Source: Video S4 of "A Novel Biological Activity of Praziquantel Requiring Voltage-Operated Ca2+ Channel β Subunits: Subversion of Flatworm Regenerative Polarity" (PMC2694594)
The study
The authors work with the free-living flatworm Dugesia japonica (asexual clonal GI strain). They study how the antischistosomal drug praziquantel affects regeneration after cutting, and use in vivo RNAi to test the role of voltage-operated calcium channel subunits, including two β subunits, Cavβ1 and Cavβ2.

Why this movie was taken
It is part of the description of worms after β subunit RNAi. Knockdown is done by feeding worms bacteria that express double-stranded RNA. This file shows a worm given Cavβ2 RNAi, about 1 week after the feeding cycles ended; companion videos show Cavβ1 RNAi worms. The caption mentions no drug exposure. Single panel, one worm on a dark background, apparently in colour through a stereomicroscope (the methods name a Leica MZ16F with a colour CCD camera for phenotypes). No fluorescent marker is mentioned; colours appear to be the worm's own. 100 frames, given as 90 ms per frame, so about 9 s if that is the recording interval. No clock or scale bar is visible in the frames supplied.

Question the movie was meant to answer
How does a worm move after Cavβ2 RNAi, and is its motility altered?

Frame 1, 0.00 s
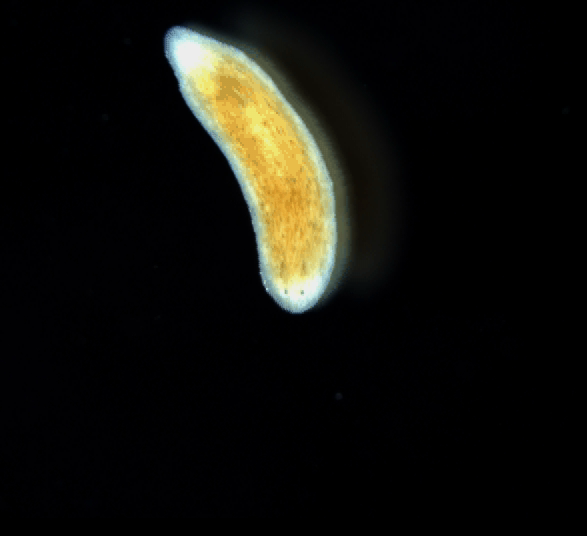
This is a whole Dugesia japonica with one pair of pigment-cup eyes marking the head, at the lower end here, and an eyeless, tapering tail opposite, so the eyes give no hint of the two-headed pattern that praziquantel can induce. The pigmented trunk houses the branched gut and pharynx. Both tips are much paler, probably because they are recently regenerated tissue that has not yet pigmented; the blunt head, without obvious auricles, would fit that.

Planarians normally glide by beating cilia on the ventral epidermis against secreted mucus. Body-wall muscle, in circular, longitudinal and diagonal layers under nervous control, steers, flattens and shortens the body, and can drive a slower, contraction-based crawl. Calcium entry through voltage-operated channels helps trigger contraction and transmitter release. In other animals, β subunits bind the pore-forming α1 subunit and tune its trafficking and gating, so Cavβ2 knockdown could alter muscle or neural excitability while leaving ciliary propulsion largely intact.

At this moment the worm holds a smooth, shallow C-bend, consistent with longitudinal muscle being shorter along its concave side. The margins are even, without kinks or local constrictions, so the body is not in gross spasm. A single posture cannot show whether it is gliding, turning or stationary.

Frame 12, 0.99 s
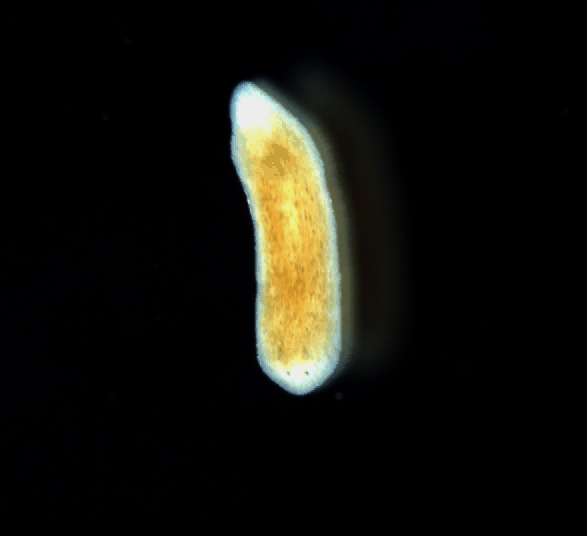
The worm is travelling head-first, so Cavβ2 knockdown has not abolished forward locomotion. The head advances about a quarter of a body length in roughly a second, if 90 ms is the true frame interval, and the tail follows along nearly the same path. The bend stays almost fixed over the ground while the body slides through it, so it now sits near the tail and the front trunk is straight. That suggests the worm is completing an earlier turn, with longitudinal muscle shortening and relaxing in sequence along one side.

No squeezing wave passes down the trunk, which fits ciliary gliding better than a peristaltic crawl, although the cilia are not resolved. The length is not quite constant, however. The head outpaces the tail until about 0.8 s and the body lengthens by about 3%. In the last two or three frames the head's advance falls to about half while the tail keeps coming, so that gain is lost and the tissue behind the head broadens by nearly 10%. This is probably a brief longitudinal shortening at the front. It is too small to call a defect, and subtle changes would need a control worm.

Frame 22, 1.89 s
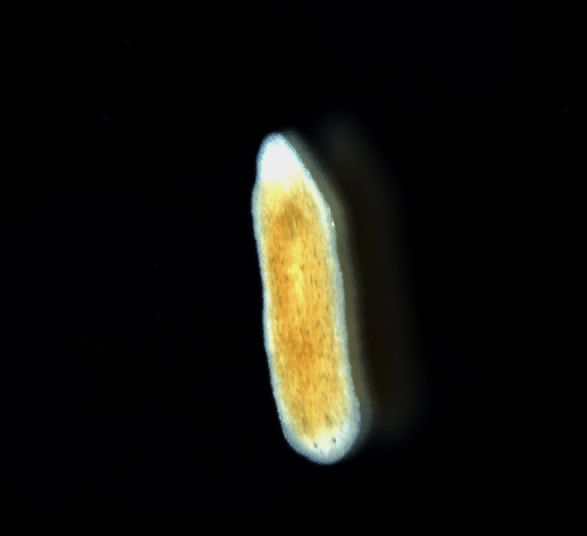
The Cavβ2 RNAi worm keeps going head-first, slowly at first and then at its earlier pace, and both ends of the body take part. Head and tail both creep at no more than about 0.2 body lengths per second until about 1.4 s, so the slowdown that began at the front has spread to the whole worm. Both then speed up, the head to about 0.3 body lengths per second and the tail a little less, so the body lengthens by about 4% and the trunk narrows by about as much. That suggests longitudinal muscle relaxing, possibly with circular muscle squeezing a nearly constant volume, and it reverses the earlier frontal shortening. The earlier broadening was therefore transient, not a sustained contracture.

The head also swings slightly to the worm's left, opposite to the old bend, while the tail curve straightens. The left head margin bulges a little, probably local muscle adjusting as it steers. Longitudinal muscle can thus still shift its balance between sides. No contraction wave passes along the trunk, so cilia remain the likely propulsion, with muscle adding the small length change. Whether that change exceeds normal remains open.

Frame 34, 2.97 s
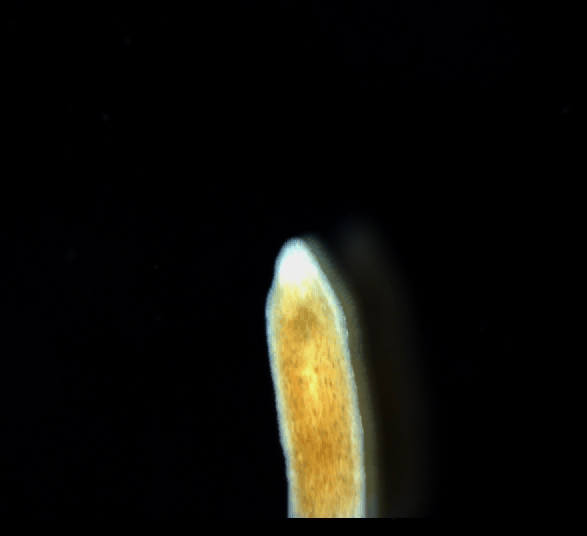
The Cavβ2 RNAi worm keeps gliding forward and reverses its steering, so body-wall muscle can still adjust its left-right balance within about a second. The head first continues drifting to the worm's left, then from about 2.4 s swings back to its right. The front trunk follows, leaving a shallow bend concave on the right, probably from longitudinal muscle shortening there while the left side relaxes.

Head advance slows by about a third as this turn begins, and the tail slows briefly just afterward before recovering. The body shortens only about 1–2% while both ends remain visible, so this is a slight steering adjustment, not a contraction cycle. The tail still covers roughly 0.3 body lengths per second with no travelling constriction, supporting ciliary propulsion.

The right margin at the tail base becomes more stepped, probably from small local contraction. The head then leaves the field, so its later behaviour cannot be judged, and the smooth glide alone does not exclude a subtle defect.

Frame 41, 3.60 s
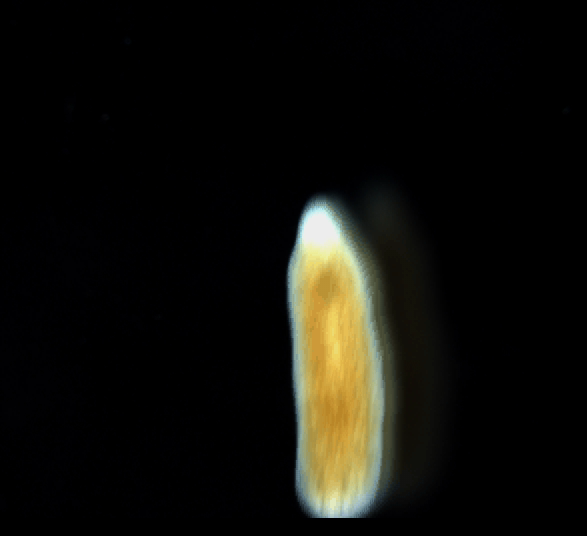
The Cavβ2 RNAi worm has not reversed its gait: it goes on gliding forward while the dish is moved back beneath it. Its tail slows, pauses at about 3.15–3.24 s, then moves backward with growing speed, reaching roughly a body length per second in the last step. Faint specks that had lain still on the dish start to shift tailward just as the tail slows, and until they fade at about 3.5 s they shift faster than the worm does. Once their motion is subtracted, the tail still advances at about a third of a body length per second through the apparent pause, its usual pace. The ventral cilia therefore probably keep beating. In the last step the whole body streaks lengthwise without shortening visibly, and thrust can no longer be separated from the dish. A muscular withdrawal should instead pull the front back toward a lagging or anchored tail.

The worm's own change is in shape. The trunk bends further toward the worm's right and broadens by up to about 10%, perhaps through longitudinal muscle shortening on that side with mild flattening, though blur inflates the last widths. The rear keeps its tapered form, with no travelling constriction. Pale frontal tissue is now coming back into view, but the eyes are not resolved.

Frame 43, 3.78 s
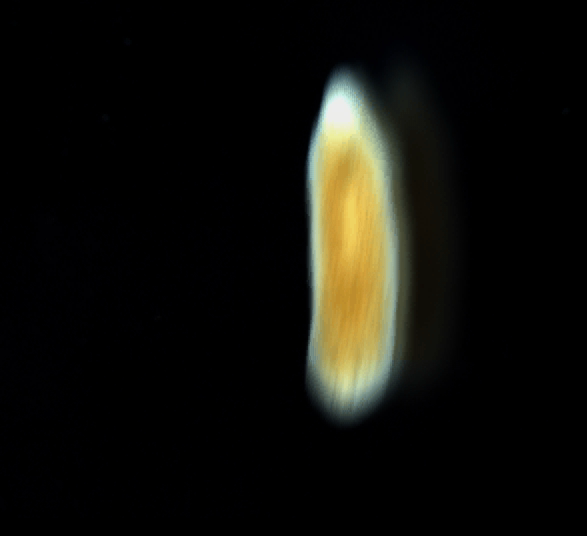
The Cavβ2 RNAi worm is being carried tail-first with no sign that it is powering the move. Tail, trunk and head shift together by about a third of a body length in 0.18 s, near two body lengths per second and faster than before. The trunk keeps its width and its shallow bend, concave on the worm's right, and no contraction wave passes along it. Neither ciliary gliding nor a muscular withdrawal would plausibly do this without a shape change, and the dish was already moving the same way, so this is the same displacement at its fastest. The specks that stay fixed here lie outside the dish; the ones lying in it are too smeared to follow, so forward gliding underneath cannot be tested.

The whole head is back in view, still blunt and pale. Two short dark streaks there are probably the eyes, smeared lengthwise. A pale midline patch in the rear trunk may be the pharynx. The retained bend suggests steady muscle tone, but this interval says nothing about propulsion.

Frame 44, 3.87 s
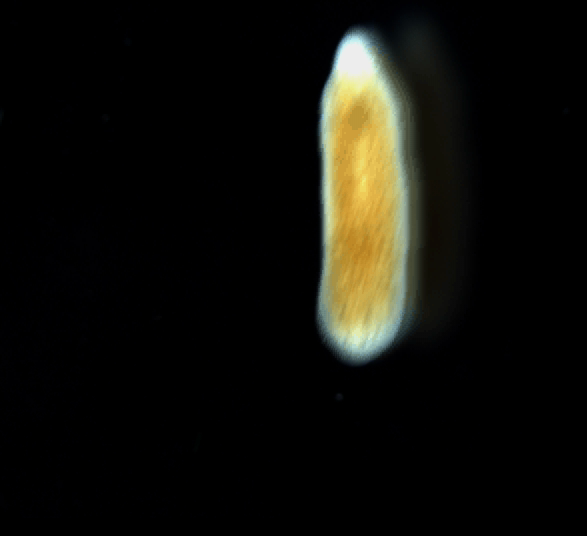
The Cavβ2 RNAi worm is still being carried tail-first, with no sign of its own muscles or cilia driving it. The midline patch shifts back by about 0.15 body lengths in this single 90 ms step, slightly slower than before, with a small drift to the worm's left. Trunk width stays the same and no constriction appears. The body looks about 2% shorter, but its ends are less smeared now, so this is not evidence of longitudinal contraction.

The shallow bend, concave on the worm's right, persists, so body-wall muscle is probably holding its tone while the worm is displaced. The pale midline patch keeps its place in the trunk, as an internal organ such as the pharynx would. A dark oval spot is now clearer behind it, perhaps the mouth region or gut contents, though neither can be confirmed. Similar dark streaks run along the trunk, so the earlier identification of the eyes is less secure.

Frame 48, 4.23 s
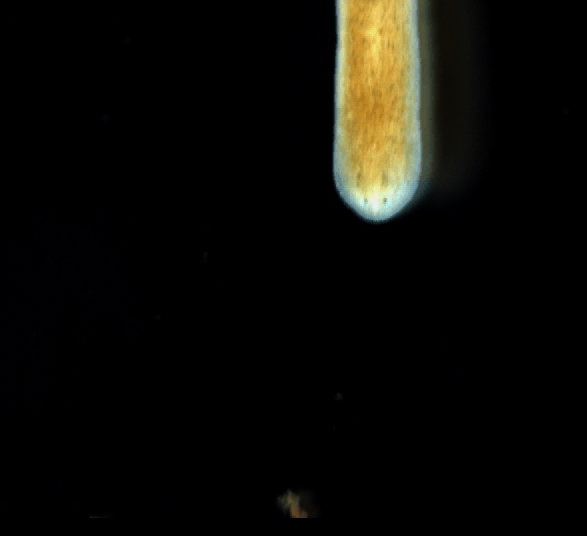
The Cavβ2 RNAi worm is still being displaced tail-first, but the passive motion is dying away: the head retreats about 0.16 body lengths in the first step, 0.11 in each of the next two and only 0.04 in the last. A clump of debris ahead of the worm and a small speck lying in the dish move the same way, so the dish is carrying it. The worm trails that speck by a little over 0.1 body lengths in the last 0.27 s, which means it is advancing over the dish at about 0.4 body lengths per second. The ventral cilia are therefore probably beating forward throughout, hidden by the larger backward shift.

The worm also changes shape. Its bend, concave on the right, largely straightens in the visible front part, probably because the longitudinal muscle on that side relaxes, and the head tip becomes more wedge-shaped. Width is steady, so no sustained contracture appears there; the tail leaves the field.

With less blur, one pair of eyespots is clear in the pale head, confirming its polarity. The fainter dark pair just behind is probably pigment or anterior gut, and the earlier smeared streaks could have been either pair.

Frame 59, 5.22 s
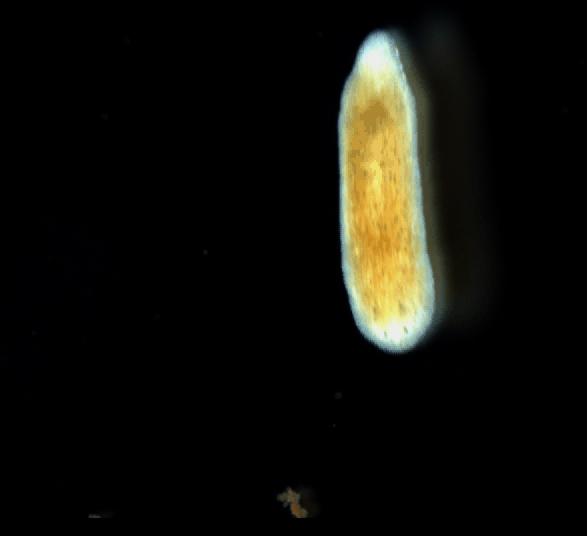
The Cavβ2 RNAi worm carries straight on gliding head-first, with no visible pause after the passive displacement. The debris ahead now stays fixed, so this advance is the worm's own. The head covers about 0.4 body lengths in the interval, the same pace it held relative to the dish as the displacement ended, so the ventral cilia probably never stopped. That is somewhat faster than the first three seconds; mechanical stimulation might have raised the speed, but that is a guess.

From about 4.7 s the head turns to the worm's left, the eyespots tilt with it and the front trunk becomes shallowly concave on that side. Left longitudinal muscle is probably shortening while the right relaxes. The head slows slightly as the turn starts and then quickens. The wedge-shaped head tip rounds again, so that change was transient. The tail re-enters still tapered, body length is steady once both ends show, and no contraction wave passes along the trunk. Propulsion and steering both persist after knockdown; a subtle deficit would need controls.

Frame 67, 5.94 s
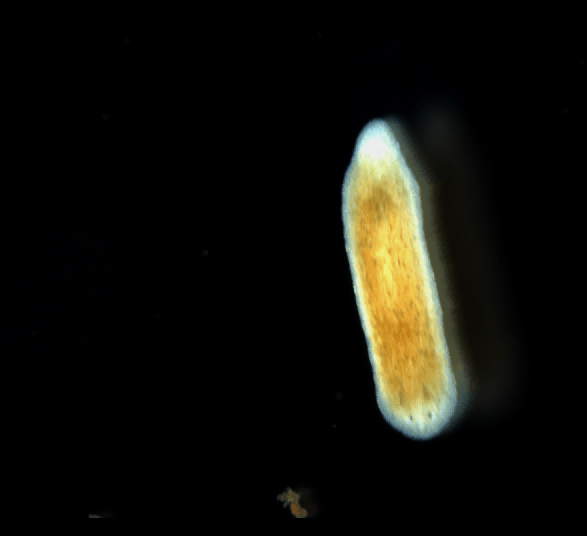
The Cavβ2 RNAi worm finishes its left turn and brings its trunk onto the new heading, so the steering muscle contracts and then lets go within about half a second. The head swings left fastest up to about 5.5 s, then the eyespots level out again. The front trunk straightens behind it, and the leftward bend shifts toward the tail as the body slides forward, probably because left longitudinal muscle shortens in sequence and releases at the front.

Head advance slows by roughly a third mid-turn while the tail keeps coming, shortening the body by about 2–3%. The head then speeds up again, length recovers and the front trunk narrows by around 10%. That fits longitudinal muscle relaxing as circular muscle squeezes, much like the earlier slow-and-stretch episode. The small repeats could be ordinary steering adjustments or a mild knockdown effect; one worm cannot say which. Average speed stays near 0.4 body lengths per second past stationary debris, without a travelling constriction, so cilia probably still drive the glide.

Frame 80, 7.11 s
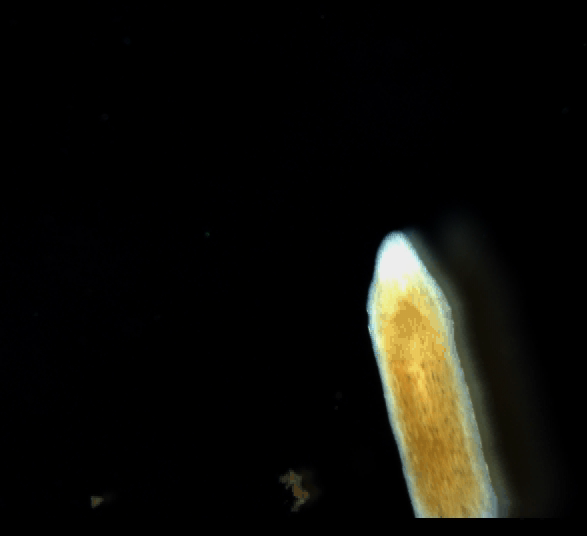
The Cavβ2 RNAi worm glides head-first on its new heading, stretching and then slowing. Until about 6.6 s the head outpaces the tail and the body lengthens by 3–4%, probably as longitudinal muscle keeps relaxing after the turn. The tail slips back in the step after 6.30 s, but the debris shifts back even further. Once this second, smaller dish movement is subtracted, the worm's speed hardly changes there.

Afterward the debris is still, so the slowing is the worm's own. It begins at the front: the eyespots lose roughly a third to half their speed before leaving view, while the tail keeps coming for a few frames and then loses about a quarter, so the body shortens again by about 2% by 7.0 s. The tail base broadens by about 7% and its left margin grows more stepped, probably through local muscle contraction or flattening. Reduced ciliary thrust or greater drag could add to the slowing. The trunk shows no travelling constriction, so muscle seems to modulate a mainly ciliary glide, though this cannot establish whether the slowing is a knockdown effect.

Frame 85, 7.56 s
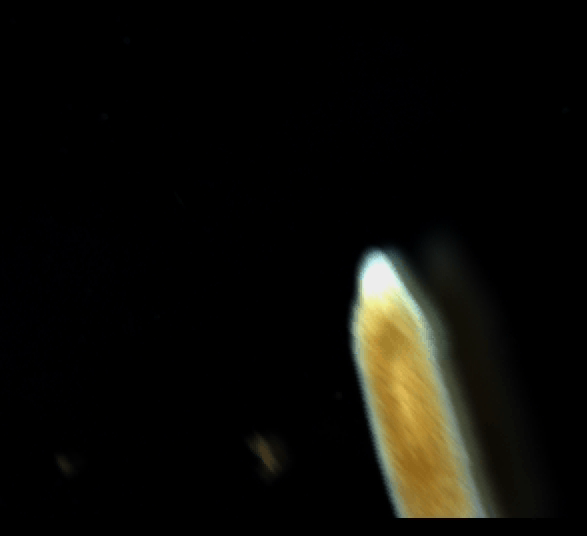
The Cavβ2 RNAi worm picks up speed again and keeps gliding even while the dish is moved under it. Up to 7.38 s the tail climbs back to about a third of a body length per second past stationary debris, the pace it held before slowing, so the slowing was a passing phase and not the approach to a stop. From about 7.47 s the tail appears to slow, then shifts backward and toward the worm's right. The debris clump and a small bright speck shift and streak the same way, so the dish is being repositioned again. Once that is subtracted, the tail still moves forward by at least its usual step, within the limits set by blur. The ventral cilia therefore probably keep beating through this dish movement too.

Body-wall muscle does little here: the trunk stays straight and the tail base is no wider, with no contraction wave or withdrawal. Other faint specks stay fixed throughout, confirming that they lie outside the dish. Continuous propulsion argues against gross paralysis, but not against a subtle deficit.

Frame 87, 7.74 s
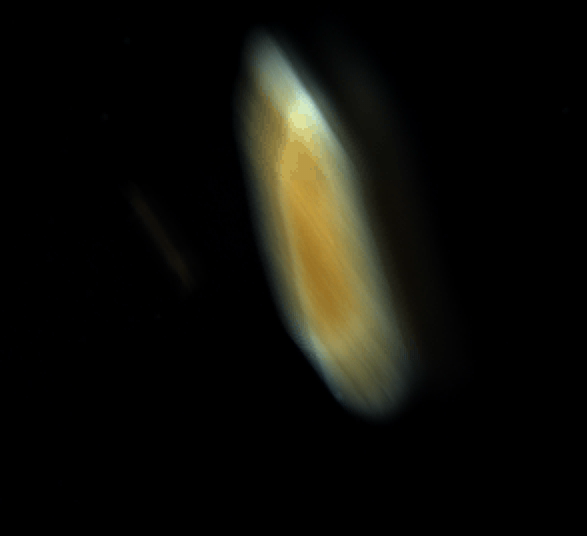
The Cavβ2 RNAi worm is being carried tail-first and toward its own right by another dish movement, not retreating under its own power. The tail tip shifts back by roughly 0.15 body lengths to 7.65 s and about half a body length, three times as far, in the next step. Debris in the dish shifts and streaks the same way, while the specks outside the dish stay fixed. A withdrawal driven by longitudinal muscle should shorten the worm, but tail, trunk and returning head travel together on nearly the same heading.

The trunk holds its width and stays straight to 7.65 s, suggesting that the body wall keeps steady tone without an obvious contraction to the disturbance. In that step the worm lags the debris by about 0.04 body lengths, close to one step of its normal glide, so the cilia are probably still driving it forward. The broader, longer outline at 7.74 s is not evidence of flattening or stretching, because the smear runs obliquely across the body. The blunt, pale head is back in view, but its eyespots are not resolved. In this last step the blur is too large to test ciliary propulsion or a knockdown effect.

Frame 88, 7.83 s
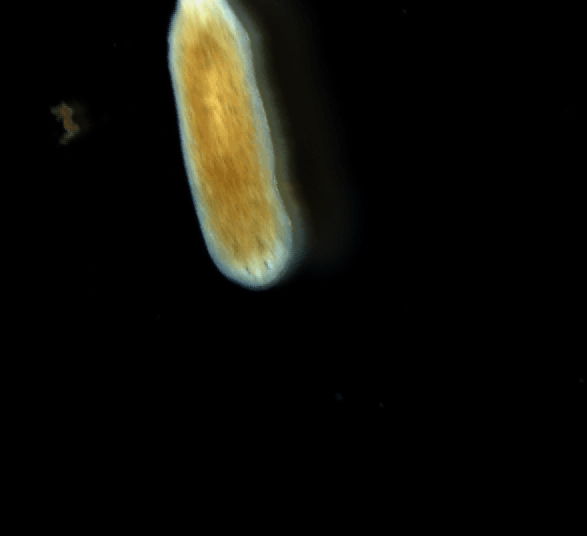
The Cavβ2 RNAi worm comes through this dish movement intact, with no strong muscular withdrawal. Its head is carried a little under half a body length backward and toward its own right. The debris beside it moves almost the same way and is now sharp, so the movement is over or nearly so. The worm lags the debris by roughly 0.1 body lengths, at least what continued forward gliding would give, but the smear at 7.74 s makes this weak evidence that cilia keep beating.

The trunk is back near its normal width, with no constriction, supporting the view that the earlier broad outline was blur and not flattening. The front trunk is a few percent wider than before the worm slowed, which could be a mild muscular shortening. The blunt head is held straight, with its eyespots level across it. Its left margin is slightly wavy and steps outward at the head, perhaps from small local muscle contractions, but blur hides when these arose. The pale midline patch lies near mid-body, where the pharynx would be. The tail is out of view, so the whole length cannot be measured.

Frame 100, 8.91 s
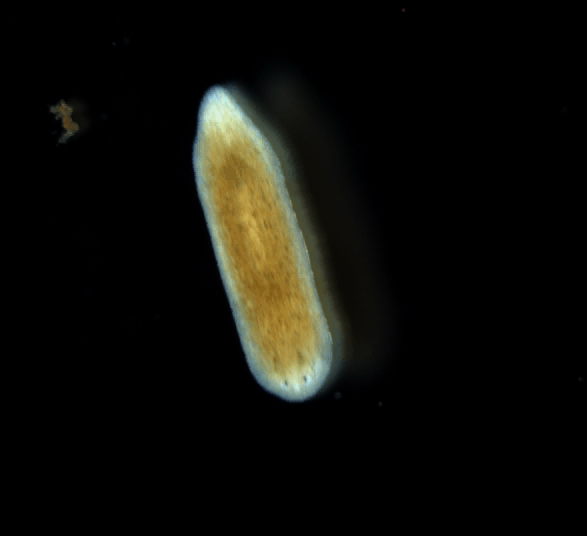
The Cavβ2 RNAi worm is gliding head-first under its own power past stationary debris, and it regains speed. The head advances steadily at about 0.27 body lengths per second until roughly 8.4 s, then at about 0.4, close to its earlier pace. During the slow phase the tail keeps pace or gains slightly, and the front of the body shortens by about 4% by 8.3 s; the body then lengthens by about 2% as the head quickens. Longitudinal muscle is probably contracting and then relaxing while ciliary thrust or drag changes.

With the tail back in view, the body is about 5% shorter and about 5% wider at mid-trunk than when it was last seen whole, before the worm slowed. Part of that shortening predates the dish movement, and a similar length was reached during the earlier turn, so this is at most a mild contraction and not a strong withdrawal. Whether the disturbance contributed cannot be told. The step on the left margin behind the head smooths out by about 8.5 s, so that local contraction was transient.

The trunk stays almost straight, without a travelling constriction. Over the whole movie, this worm keeps smooth, probably ciliary gliding and muscular steering after knockdown. No gross motility defect is visible, but a subtle one would need control worms.

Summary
Planarians glide on ventral cilia beating against mucus, while body-wall muscle under neural control steers and adjusts shape. Voltage-operated calcium channels help drive muscle contraction and transmitter release, so Cavβ2 loss could affect steering or tone more than propulsion. This worm moves head-first from the start, mostly at 0.25–0.45 body lengths per second with one dip to about 0.2, if frames are truly 90 ms apart. It leaves an old bend (0–1 s), then steers slightly left and back right (1–3 s). It turns left between about 4.7 and 5.5 s and straightens onto the new heading by 5.9 s. Its length stays within about 6%, and no contraction wave passes along it, so cilia probably provide the thrust. Scrunching, the muscular escape gait of this species, changes length by roughly half at 0.5–0.8 cycles per second (PMC6894859). The large backward shifts (about 3.1–4.2 and 7.4–7.8 s) are dish movements: specks and debris in the dish move with or ahead of the worm. Where those can be followed, the worm is still gliding forward over the dish. It ends slightly shorter and slower, then speeds up again by 8.9 s.

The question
The movie answers the first part. It shows a smooth head-first glide with steering to both sides and no paralysis, spasm or sustained contraction. The best evidence is 0–3.0, 4.3–6.3 and 7.9–8.9 s, when debris or specks in the dish are stationary. The blurred backward shifts, as at 3.60 and 7.56 s, should not be counted as the worm's behaviour. The contrast with Cavβ1 RNAi is strong: the companion worms at the same time point (about 1 week) lie folded or curled and do not travel, and the 3-day worm twists and folds without gliding. Cavβ2 knockdown in this worm therefore lacks the gross motility defect seen there. It does not show that Cavβ2 is dispensable. There is no untreated control, scale bar or measure of knockdown, and nine seconds of one worm could miss a moderate change in speed, turning or responsiveness.

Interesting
First, the worm seems to glide on while the dish moves under it: relative to specks in the dish it advances at about a third of a body length per second at 3.1–3.4 s and about 0.4 at 4.0–4.2 s. Ciliary beating may be insensitive to this disturbance. After the last, fastest movement the worm is about 5% shorter than at 6.7 s and glides slowly for half a second, but part of that shortening came earlier. Confidence is moderate for continued gliding and low for any response. Calibrated vibration or touch on control and knockdown worms would test it.

Second, speed and length change together: the worm slows as it shortens, then stretches as it accelerates (about 1–2, 5.4–6, 6.7–7.1 and 8–8.9 s). Dips in speed centred near 1.2, 2.6, 5.6, 6.9 and 8.1 s hint at a weak rhythm about every 1.2–1.5 s, with gaps. Muscle tone may alter drag or ventral contact during ciliary gliding. The coupling is clear, the rhythm uncertain, the cause unknown. High-speed imaging of cilia with tracking of length and speed in control worms could separate thrust from drag and show whether the rhythm is normal.

Third, both ends are pale, yet one bears a single pair of eyespots and the other tapers without eyes. This may be recent regeneration with normal polarity; normal pale margins or tissue thickness could also explain it. Confidence is moderate. Cutting history, later pigmentation and head and tail marker staining would decide.

